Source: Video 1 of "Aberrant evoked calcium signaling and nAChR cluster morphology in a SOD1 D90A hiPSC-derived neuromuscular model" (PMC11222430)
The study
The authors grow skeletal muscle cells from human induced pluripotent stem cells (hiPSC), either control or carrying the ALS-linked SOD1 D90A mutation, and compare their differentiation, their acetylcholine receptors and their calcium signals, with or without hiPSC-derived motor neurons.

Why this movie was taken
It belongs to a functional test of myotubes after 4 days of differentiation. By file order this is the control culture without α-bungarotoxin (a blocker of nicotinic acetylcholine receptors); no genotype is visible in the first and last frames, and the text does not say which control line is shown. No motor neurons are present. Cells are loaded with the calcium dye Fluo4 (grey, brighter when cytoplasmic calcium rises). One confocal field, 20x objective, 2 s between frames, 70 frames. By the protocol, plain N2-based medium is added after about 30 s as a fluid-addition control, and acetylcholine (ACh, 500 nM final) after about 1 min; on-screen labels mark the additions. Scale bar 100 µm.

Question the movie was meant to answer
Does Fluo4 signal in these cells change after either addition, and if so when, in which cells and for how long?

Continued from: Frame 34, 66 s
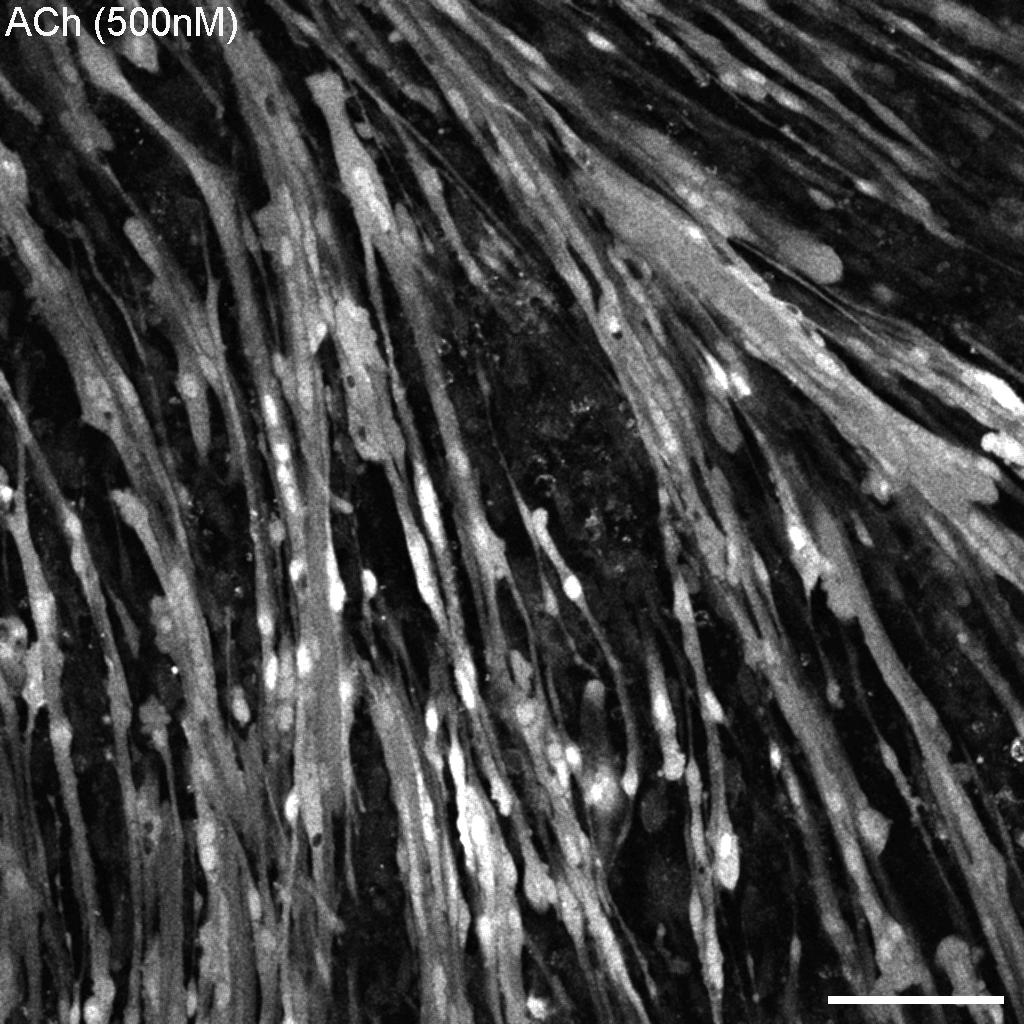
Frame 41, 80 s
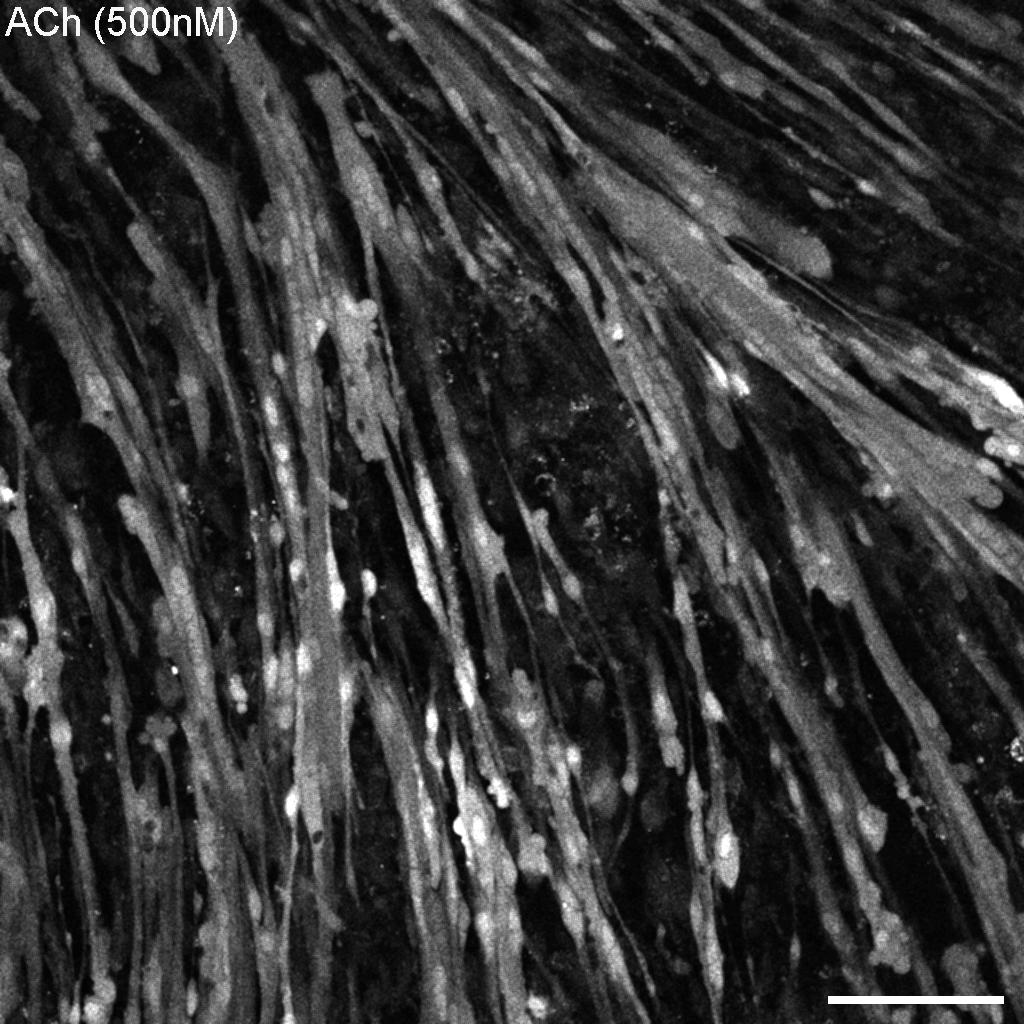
The myotubes are slowly clearing calcium with ACh still present. Most broad myotubes lose only about a fifth of their rise between 66 and 80 s and stay well above the low level of the same layer before 50 s, so the response has lasted about 20 s. Some thinner and compact cells recover faster: the two-swelling slender cell beside the central debris and a blurred rounded cell below it fade steadily, while nearby bright cells hold their signal. Bleaching alone would not produce such uneven loss.

Gradual decline fits SERCA and membrane extrusion overtaking release and entry, probably as nicotinic receptors desensitise. The slower cells may have more persistent entry, weaker clearance or more calcium-buffering dye.

High calcium also comes with local shape changes. One myotube below the central debris draws its blunt end back by about 17 µm between 66 and 80 s and rounds into a knob, and a thin process lying along a broad myotube retracts about 25 µm between 70 and 76 s. Rounded bulges grow on the edges of several other cells. Calcium-driven contraction pulling poorly anchored ends free, or membrane blebbing, could do this. Most myotubes move very little, so there is still no coordinated shortening across the culture.

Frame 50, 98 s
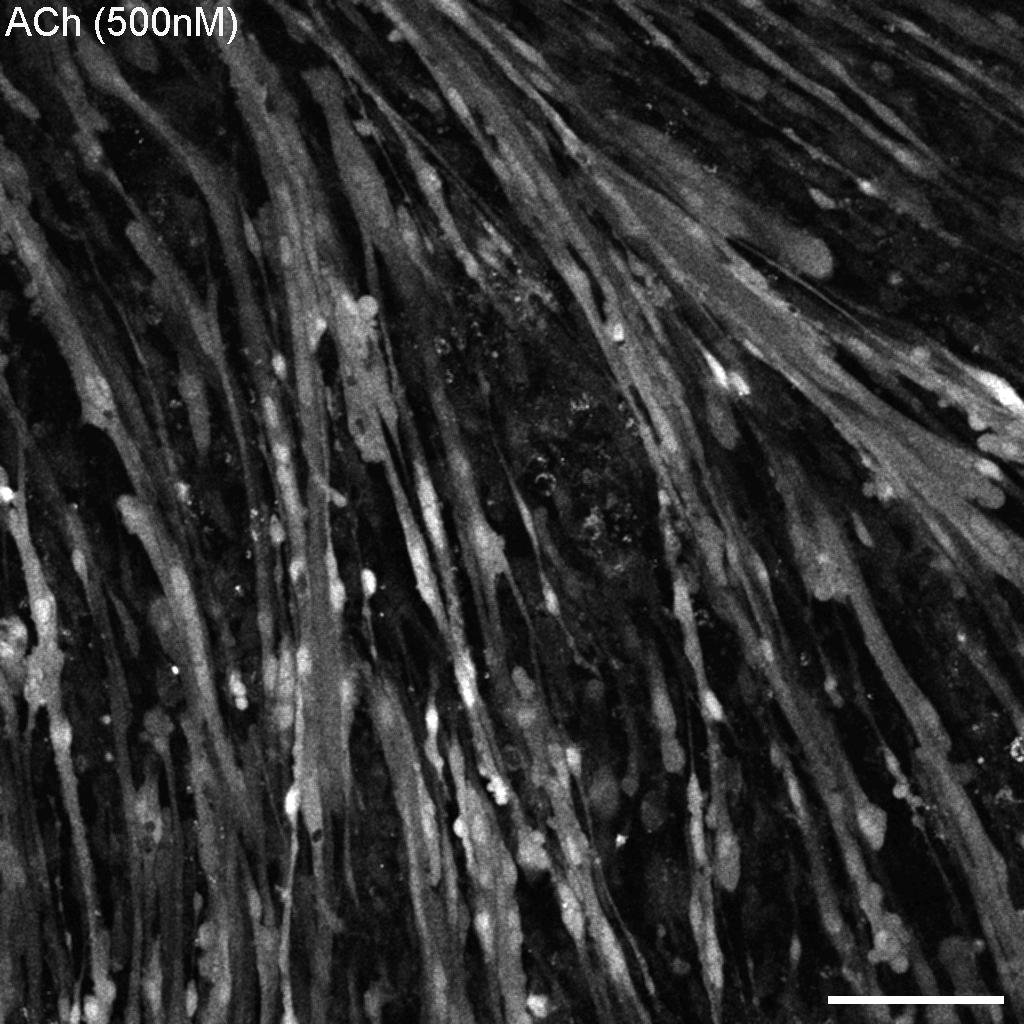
The broad myotubes are still clearing calcium 40 s after ACh was marked, gradually and without a new shared wave: about 60% of their rise remains. The focal plane is steady, so the dimming can be followed within individual cells. Recovery is incomplete, unlike the spontaneous flash that ended within about 4 s. This fits pumps slowly outpacing a waning calcium supply as receptors desensitise. Photobleaching is probably a minor part, because resting Fluo4 in the same layer did not fade between 20 and 48 s.

Single cells have begun to fire again. A small cell or process against one broad myotube brightens at 82 s and fades over several seconds. At 92 s a cell lying in a dark gap between myotubes, which had not visibly responded to ACh, rises about fourfold within 2 s and is only slowly falling at 98 s. Their neighbours do not follow. Other cells simply recover at their own pace: the two-swelling cell beside the central debris is almost lost by about 88 s, while a slender cell next to it keeps a bright swelling through 98 s. Such contrasts suggest separate calcium handling rather than a shared cytoplasm.

The rounded bulges persist, and the end that retracted earlier creeps back only about 3 µm more, so shape change has nearly stopped.

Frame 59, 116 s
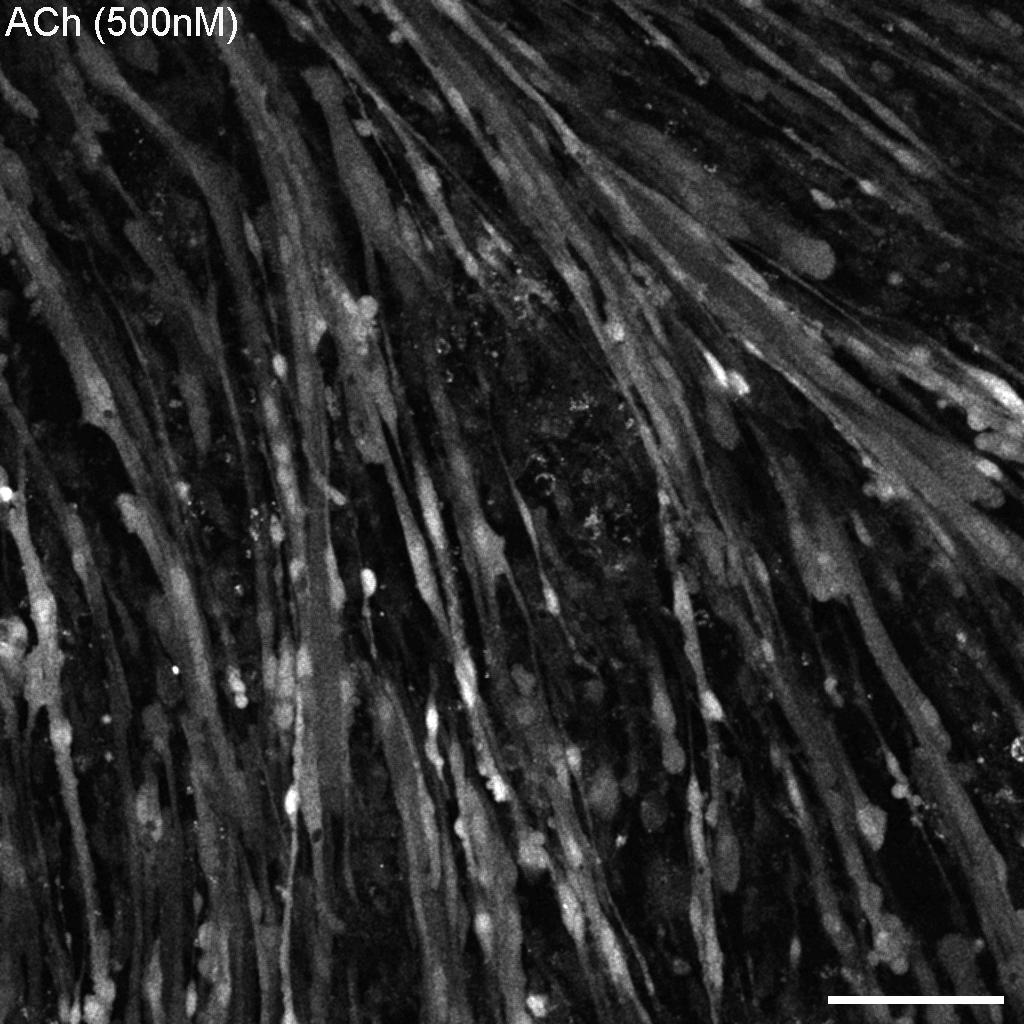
The broad myotubes continue the same slow calcium recovery, now nearly a minute after ACh was marked, with no second shared rise and a little under half of their rise remaining. They fade gradually along their whole length, as would be expected if clearance acts throughout each cell rather than from one end. The response outlasts the spontaneous events many times over.

A few single cells cycle against this decline. The small cell or process against a broad myotube that fired at 82 s fires again at 100 s and is dim by about 108 s. A blurred cell at the edge of the central debris, dim at 98 s, swells modestly until about 106 s and fades by 114 s. The cell that fired at 92 s is back to its starting level by about 110 s, a transient of nearly 20 s. Single-cell events after ACh can thus be slow as well as brief, and clearance works well in at least some cells.

Several compact cells and slender swellings, including the small rounded cell with a thin tail left of the central debris, lose little signal and now stand out more beside the dimming myotubes, as do the ovals along the myotube edges. Those ovals could be nuclei, where Fluo4 often reads brighter, or attached mononucleated cells that clear calcium more slowly. The bulges and myotube lengths remain essentially unchanged, so falling calcium brings no visible relaxation.

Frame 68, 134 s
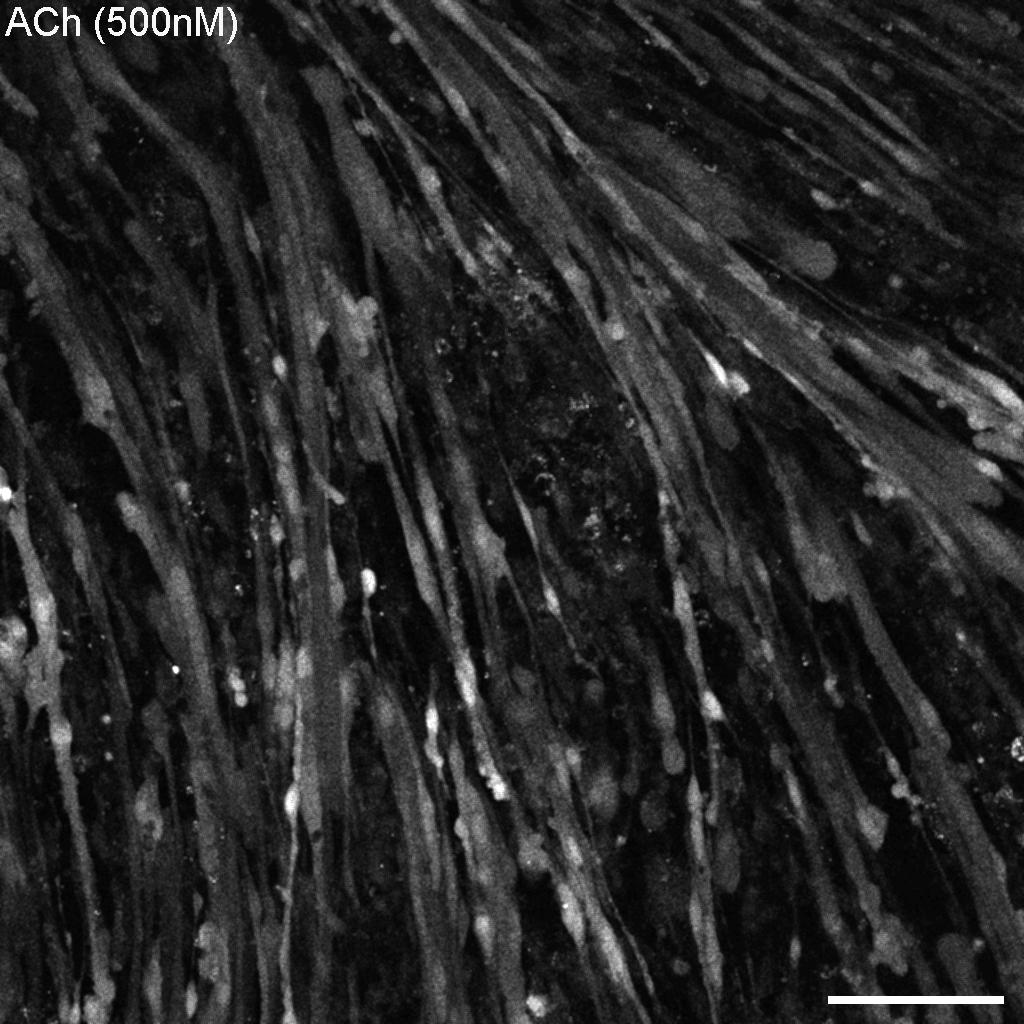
The broad myotubes are still recovering slowly 76 s after ACh was marked, losing only a little more Fluo4 signal, without shortening, a second shared rise or a spreading wave. About 40% of their rise remains, so calcium has probably not returned to rest. Many compact cells and slender swellings stay bright, again suggesting slower clearance, more dye or thicker cell bodies.

Two single cells fire at 118-120 s. A blurred cell at the edge of the central debris triples its signal between 116 and 118 s, holds it to 120 s and is back to its dim state by about 128 s, while the specks around it hold their place. The small cell or process against a broad myotube brightens at the same time, as it did at 82 and 100 s. Three events 18-20 s apart suggest a slow calcium oscillation, perhaps cycles of store release and refilling, although whether residual ACh drives it or it is spontaneous cannot be told. The two cells lie far apart and the myotubes beside them do not follow, so their shared timing may be chance and this is not a renewed collective response to ACh.

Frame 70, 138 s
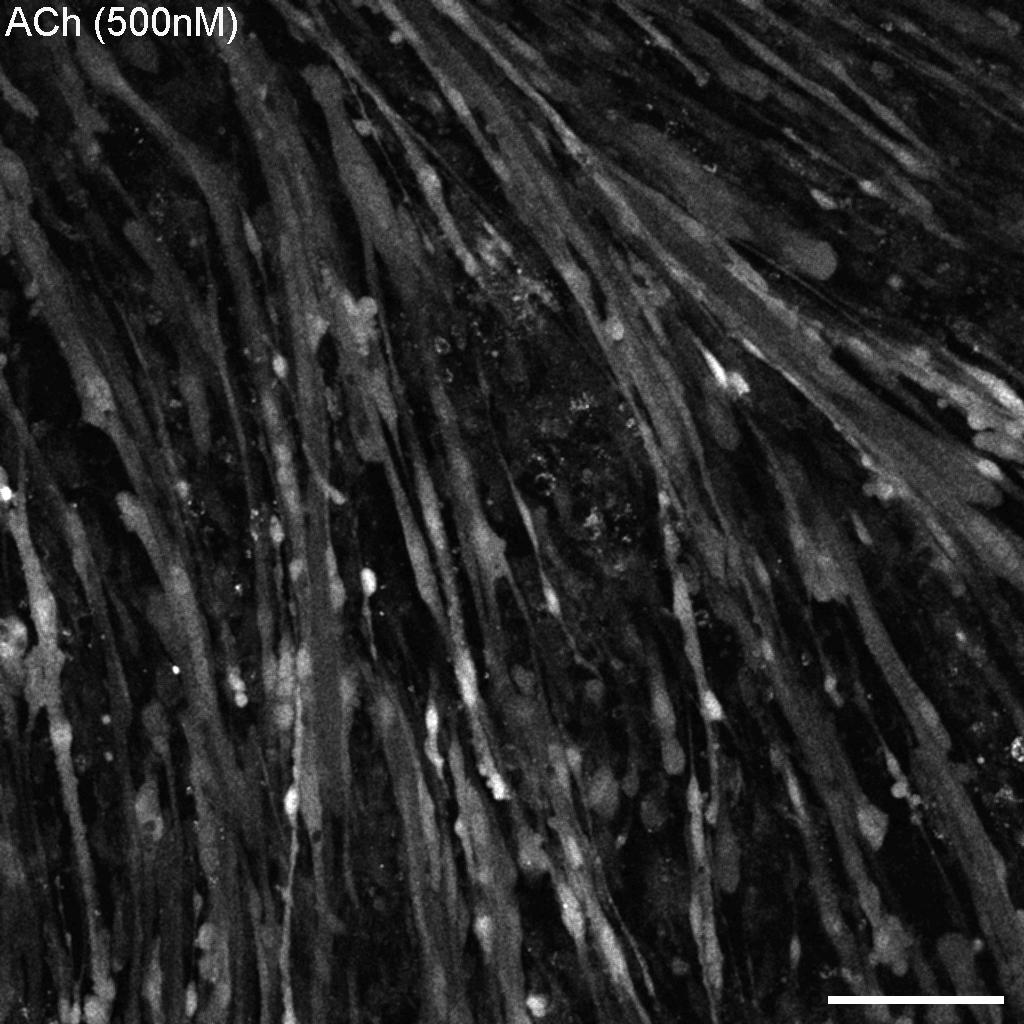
The muscle cells show no distinct new calcium event in these last 4 s. Broad myotubes hold nearly the same Fluo4 signal from 134 to 138 s, the brightest compact cells and slender swellings stay bright, and no cell flashes or visibly shortens. A few gaps and faint rounded profiles change slightly, including a dark gap beside the knobbly cells, which suggests a small focus shift.

The movie therefore ends 80 s after ACh was marked with the myotubes apparently still above their low level before 50 s. This points to slow, incomplete recovery, probably with a little residual entry or release nearly balancing SERCA and membrane extrusion. However, the earlier focus changes prevent an exact comparison with rest, and the movie is too short to show whether calcium returns fully.

Overall, medium was followed only by isolated single-cell events, whereas ACh was followed within about 4 s by a culture-wide, sustained rise. Nicotinic receptors are the likely route, but this movie cannot prove it without a blocker such as α-bungarotoxin.

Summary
Muscle cells keep resting calcium low by pumping it into the sarcoplasmic reticulum and out across the membrane. In skeletal muscle, ACh opens nicotinic receptors and depolarises the membrane, which leads to store release and some calcium entry. Here most long cells rested until 58 s, while a few fired isolated transients, some repeatedly (one at 2, 22 and 46 s), and one lit along about 70 µm at 40 s and ended by 44 s. Medium (28 s) triggered no collective rise. After the ACh label (58 s), a group of cells brightened by 60 s and cells across the culture by 62 s.

The focus shifted, but 0 s closely matches 58 s in depth, and debris at 98 and 138 s matches 38 s approximately, so the rise is secure. Myotubes reached about four to five times their resting signal, then declined slowly and unevenly, with about 60% of the rise left at 98 s and 40% at 138 s, probably as clearance outpaced a waning supply. During this decline a few single cells fired again.

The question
Partly answered: the response to ACh is clear, but its full duration and mechanism are not. Medium was followed only by isolated events, about as frequent in the 20 s after its label as before, with no shared rise before the focus drifted at about 50 s. ACh was followed within 2-4 s of its label by a rise in most long, aligned cells and several compact or process-bearing cells. It lasted at least 78 s, to the last frame, although some thin cells recovered within 20-30 s. Focus shifts at 58-66 s blur the exact onset, peak and responding fraction.

In the companion α-bungarotoxin movies many cells still brightened after ACh, over a smaller part of the field and, in the control, not broadly until about 66 s. One field per condition cannot show whether that is partial block, toxin-insensitive receptors or field differences. In other cultured human myotubes, tubocurarine strongly reduced the calcium response to the cholinergic agonist carbachol (PMC13264364), so nicotinic receptors remain the likely route here.

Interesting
Calcium stays high for over a minute after ACh, whereas one spontaneous flash cleared in about 4 s. I am confident of the contrast, less so of its cause: persistent entry, slow desensitisation at this low ACh dose or weak clearance could each contribute. Fetal-type receptors alone need not explain it, as fetal and adult forms desensitised similarly in cell lines (PMC6767687). Entry may use T-type channels, which in cultured human myotubes mattered more than L-type (PMC13264364). Washing out ACh, removing external calcium, or blocking these channels, ryanodine receptors or SERCA would separate these.

High calcium produces no coordinated shortening, yet one myotube end retracts about 17 µm between 66 and 80 s, a thin process retracts about 25 µm within 6 s, and bulges grow on several cells. Local contraction pulling weak attachments free is my guess, with isometric tension in the anchored majority; blebbing could explain the bulges. Membrane imaging, α-actinin staining and traction measurements, with and without a myosin blocker, would test this.

Some small cells fire late. One beside a broad myotube brightens at 82, 100 and 118-120 s, and a cell with no visible ACh response rises about fourfold at 92 s and recovers over nearly 20 s. The events are clear, but whether they are spontaneous or sustained by ACh is not. Longer recordings with and without washout, followed by staining the same field for myogenin, desmin and neuronal tubulin, would show which cells they are and what drives them.

